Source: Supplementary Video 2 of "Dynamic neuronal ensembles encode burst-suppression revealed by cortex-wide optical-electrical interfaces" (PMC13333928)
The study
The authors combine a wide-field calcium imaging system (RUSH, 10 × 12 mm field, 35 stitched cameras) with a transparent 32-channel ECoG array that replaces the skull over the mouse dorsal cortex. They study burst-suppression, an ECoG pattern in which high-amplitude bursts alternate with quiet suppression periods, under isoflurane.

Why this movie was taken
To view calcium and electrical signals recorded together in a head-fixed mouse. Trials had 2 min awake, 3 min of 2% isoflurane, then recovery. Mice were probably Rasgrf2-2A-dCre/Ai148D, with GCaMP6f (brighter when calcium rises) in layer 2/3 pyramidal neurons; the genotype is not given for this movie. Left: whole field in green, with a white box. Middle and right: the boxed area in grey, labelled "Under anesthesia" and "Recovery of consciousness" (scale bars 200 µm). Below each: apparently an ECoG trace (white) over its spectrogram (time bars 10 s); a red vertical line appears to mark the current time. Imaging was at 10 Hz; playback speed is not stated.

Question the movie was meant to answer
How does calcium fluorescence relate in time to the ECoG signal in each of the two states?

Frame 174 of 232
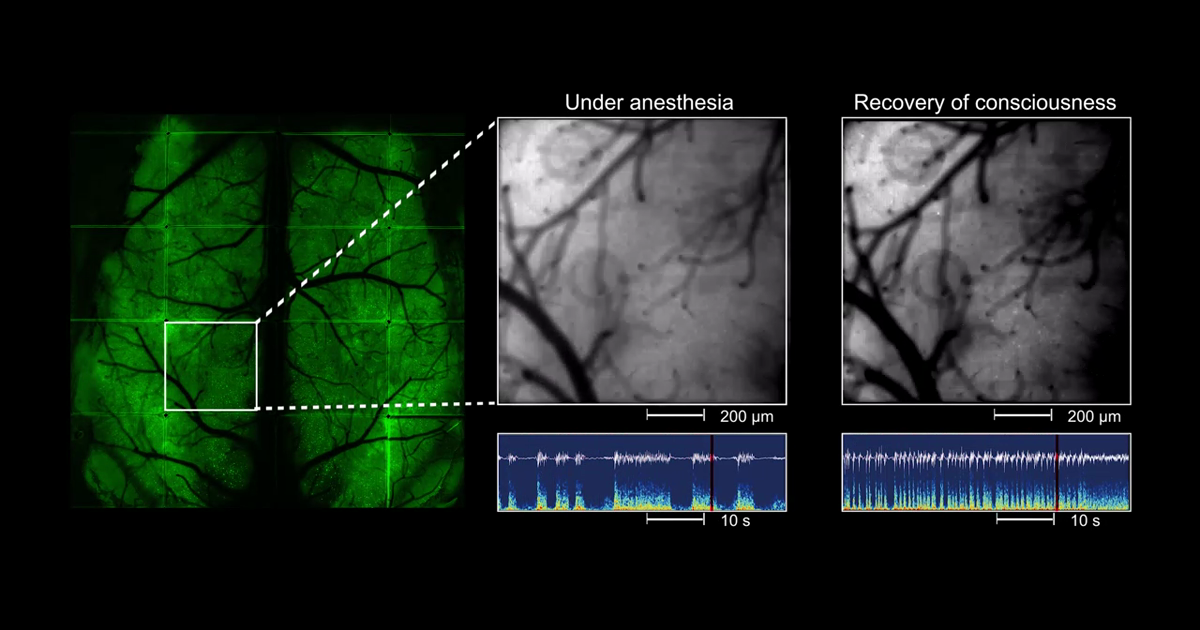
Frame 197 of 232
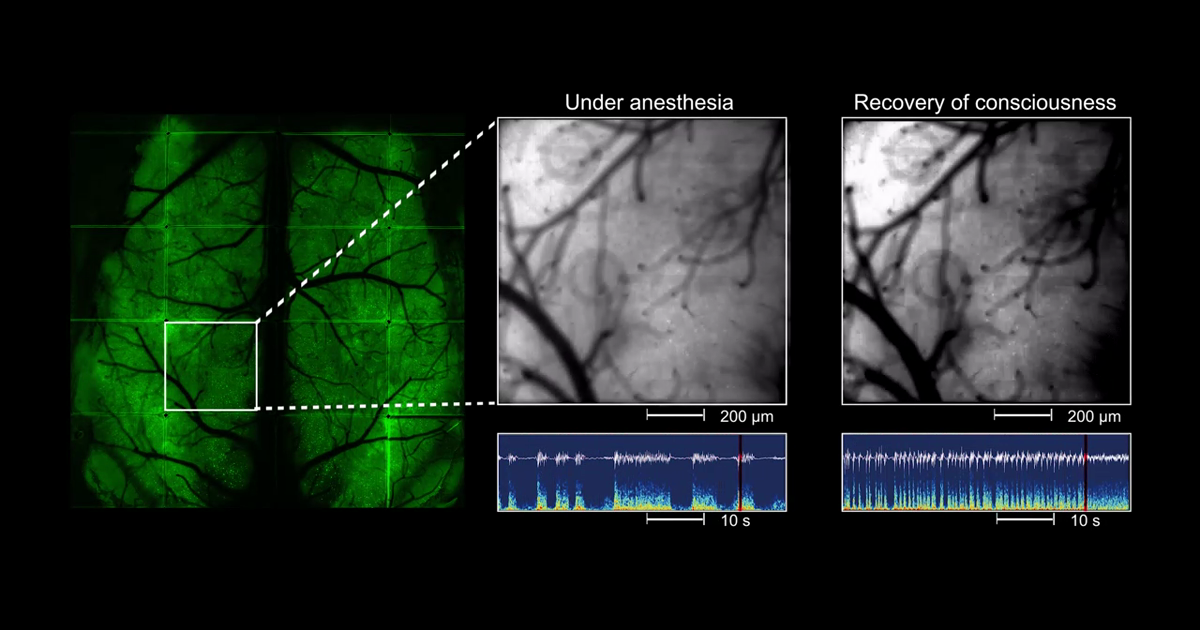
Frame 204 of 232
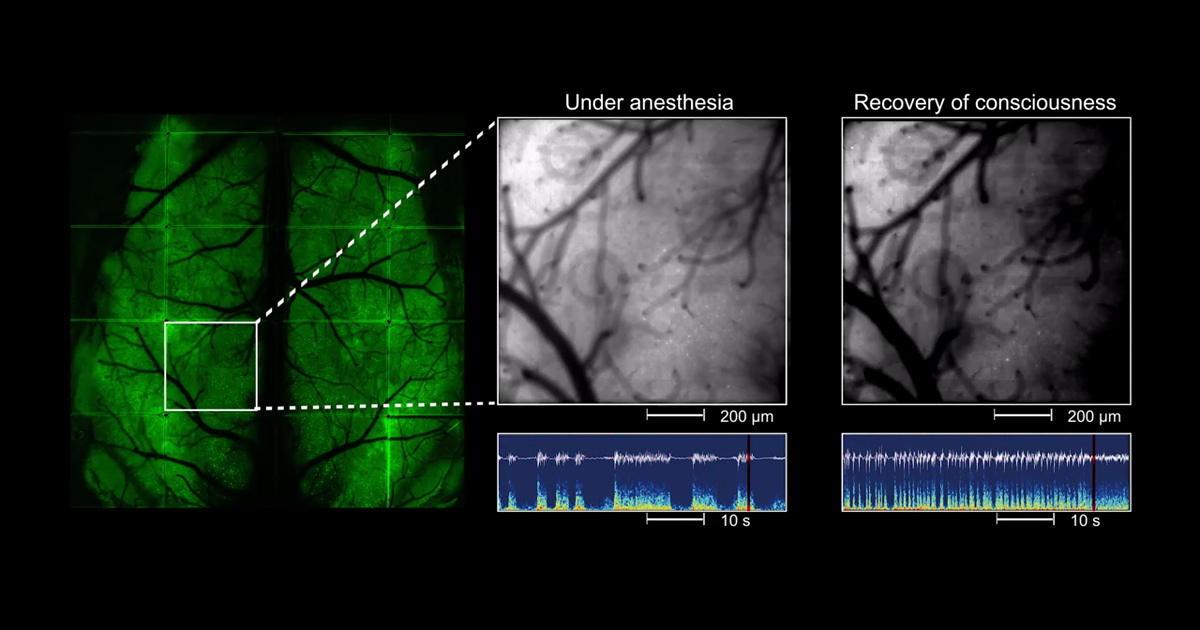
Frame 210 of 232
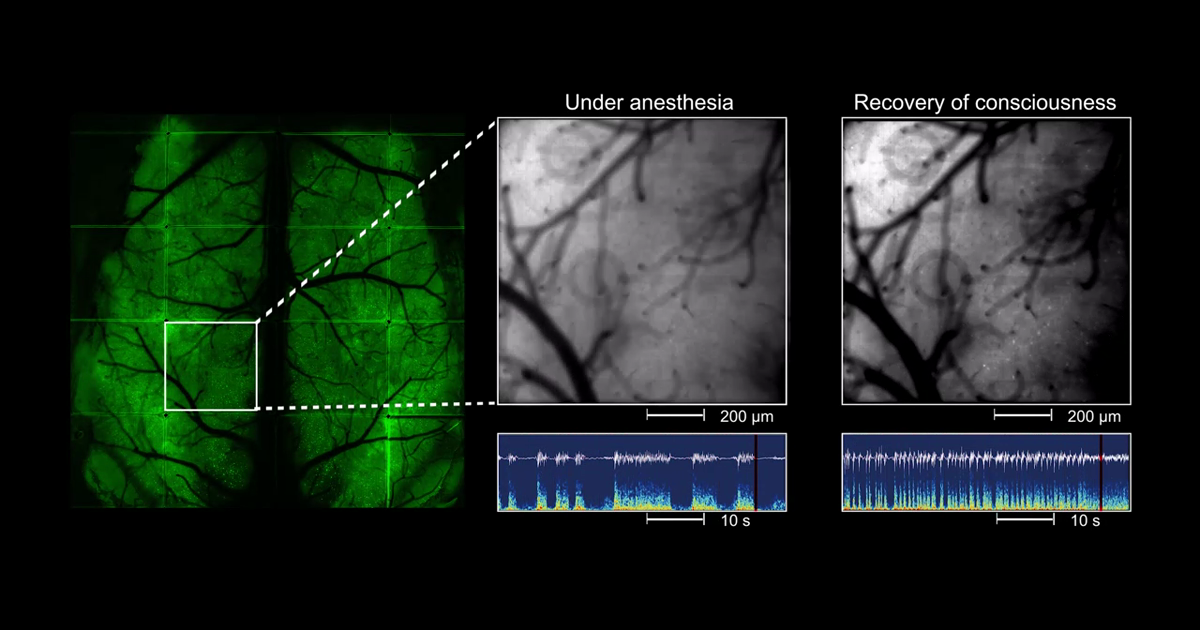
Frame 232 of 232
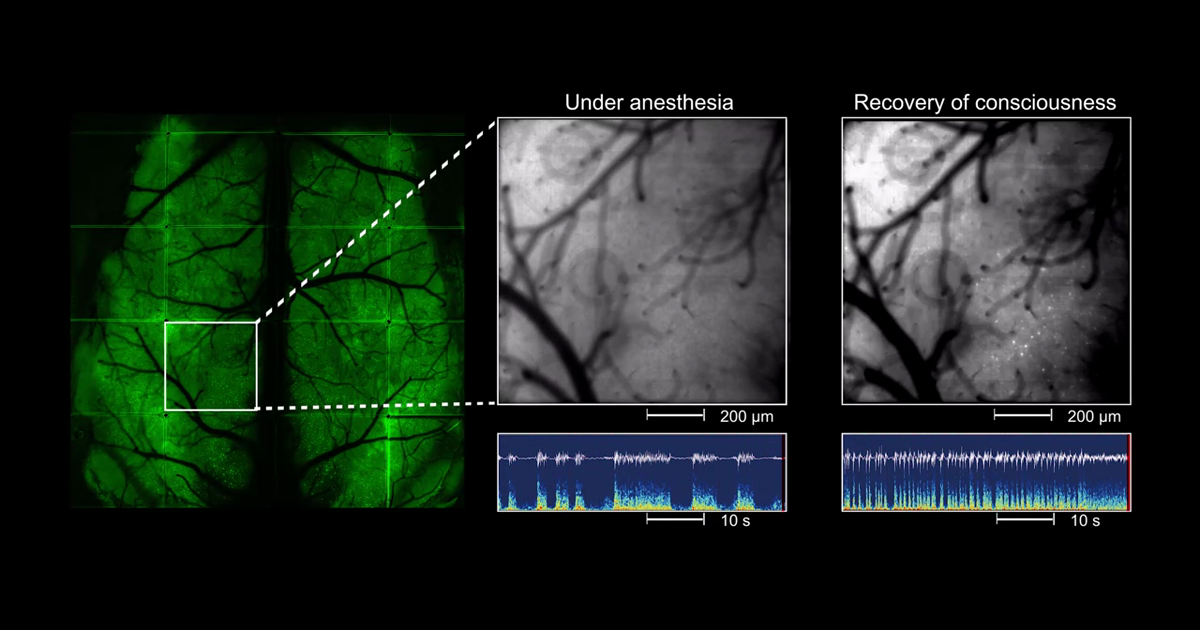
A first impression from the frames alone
Raised calcium and grouped cell surges persist after the large ECoG deflections end. Seen: after the last large deflections the patch dims briefly (frame 204). It then stays raised from about frame 210, and many points, probably somata, are conspicuous at frames 212, 218, 225 and 232. The notes count three clear surges about 1.6 s apart, slower than the earlier 0.6 to 1 s flashes. Established: smaller ECoG normally means less synchronous current, and it does not require low firing. Unexplained: many cells still rise together while the displayed ECoG shows no matching large event. Inference: local assemblies may fire with dispersed currents during emergence, or arousal, movement or neuromodulators may be driving superficial cells. Slow GCaMP decay plus drift in focus is a weaker alternative. This looks like a change in how calcium relates to ECoG within the recovery epoch, but only a few seconds are shown.

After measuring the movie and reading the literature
Many cells stay active after big waves end
In one recording of a mouse coming out of isoflurane, about three times as many bright points, probably cells, are active in one patch of cortex after the large brain-surface waves stop, and they still rise partly together but more loosely than before, which fits an ordinary return to wake-like activity.

The first reader saw cortex staying bright, with cells surging in groups, after the large ECoG deflections of recovery had ended. The raised level is right. The grouped surges are partly right. No test of cause was possible: the movie has no movement, pupil or haemoglobin signal, and there is one transition with about six seconds after it.

Large deflections stop near frame 197. Before that, calcium followed the ECoG by about 0.4 s in four of four blocks, so the two records are reasonably aligned here. The anaesthesia panel is not: it has abrupt one-frame drops and no stable lag.

After the last deflections the patch dims, then rises from about frame 205. Its peaks are hardly brighter than earlier flashes; the dark intervals have gone. Among 161 bright points, probably cells, about 10 were active per frame before and 34 after. With frames matched for brightness it is 13 against 35. A sign-flipped control stays flat, and the rise holds at three thresholds. Slow indicator decay does not fit, because the count first fell.

The points still rise partly together. The 65 active late exceed shuffled synchrony, while control pixels do not, with peaks at frames 207, 213, 217 and 225. Their mean pair correlation, 0.053, is about half that of four earlier windows, 0.10-0.13. Late switch-on times are clustered at two of three thresholds. So grouping persists, but more loosely. The spacing of 0.9-1.7 s rests on three gaps and is no rhythm.

I first judged that the points were independent and largely new. Further tests went against both: independence held at one threshold only, and earlier windows show similar turnover.

The simplest reading is ordinary emergence: the cortex leaves a flash-and-silence pattern for sustained, loosely correlated activity, whose currents add up less at the surface. Arousal or movement may drive it. Those steps are inference. The other parts of the patch also rise, so nothing shows that this region is special.

The source paper already plots this across cortex. In Fig. 3b-c the large deflections end about 80 s after isoflurane removal, while the number of firing neurons moves to a sustained raised level that still has peaks. It states that ECoG-neuron coupling is weaker in recovery than in burst or suppression. Two-photon work found synchronised layer 2/3 activity at high isoflurane and sparse, desynchronised activity at low dose, reversibly (PMC4830828). What remains is the timing in one patch of one trial: a pointer for reanalysis, not a finding.

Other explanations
1. Arousal, movement or neuromodulator drive. Compatible with the main reading and could time the remaining surges. Untested. As a contributor, about 0.5.

2. Local assemblies that stay co-active while the displayed ECoG shows no matching event (the first reader's reading). FOR: synchrony above null and absent from control pixels; clustered switch-on at 2 of 3 thresholds. AGAINST: pair r is half its earlier value; no clustering at threshold 5; scattered light from a common background could add to it (r 0.66 with patch brightness); small ECoG fluctuations below display resolution may match. As a distinct state rather than normal waking co-activity, about 0.15.

3. Slow indicator decay. AGAINST: active points first fall to 2 at frames 200-201, then rise to 44. Below 0.03.

4. Focus, drift or display scaling. AGAINST: shifts at most 0.15 px; vessel-edge contrast falls, 1.87 to 1.70, rather than rising; matched-brightness frames still differ; sign-flipped control flat. Per-frame contrast scaling in an 8-bit compressed file is not excluded. About 0.05.

5. Blood-volume change. Could add to the diffuse background, not to point-like rises; no control. As part cause of the background, about 0.1.

6. Cursor out of step with calcium. True of the anaesthesia panel: one-frame drops of 17% at frames 174 and 210, and best lags from -2 to +12 in blocks before frame 200. The recovery panel keeps a 2-frame lag in 4 of 4 blocks up to frame 200 (trace-height measure gives 3 in one block). About 0.07.

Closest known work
PMC13333928 (source, opened): nearest. Fig. 3b-c plots sustained firing-neuron number, with peaks, after large deflections end. Same preparation and transition; cortex-wide rather than one patch.

PMC4830828 (opened in passages): nearest outside paper. Mouse layer 2/3, two-photon: sparse desynchronised activity at 0.5% isoflurane, nearly all neurons synchronised at 1.5-2%, reversed after return to 0.5%. Differs: steady doses, measured 30 min after the switch, no ECoG transition.

PMC4338011 (opened in passages; abstract): same V1 neurons awake and under isoflurane; pair correlations higher under anaesthesia. Recovery periods not included.

PMC11116703 (opened in passages): widefield; retrosplenial coactivation falls from deep to light isoflurane to awake. No single cells, awake imaging only after full recovery.

PMC7835516 (abstract only): widefield isoflurane burst suppression in rats; not emergence.

Left as new: only the timing at point scale in one patch (about threefold more active points within about 3 s, with pair r about halved).

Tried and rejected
Withdrawn: 'cells switch on independently'. It rested on one threshold (Fano 1.17 vs 1.50); at two others clustering is above null (1.99, 1.80), and the threshold-free test also finds shared rises.

Withdrawn: 'largely new cells'. In a check, 37 of 68 late points had not crossed threshold before. With the later region and thresholds 4, 5, 7 it is 17 of 67, 25 of 63 and 29 of 56. The preceding window (174-196) gives 8 of 30, 10 of 26 and 13 of 22, so turnover is not exceptional.

An earlier correlation test that chose late-active points for all windows (0.096 late) was biased and is replaced by one using each window's own active set.

A first ring-subtraction measure picked vessel edges. A bright-pixel count followed patch brightness. Match of late surges to small ECoG fluctuations not established (r 0.38, shift-null maximum 0.55). The whole-field panel is essentially constant and cannot be a control.

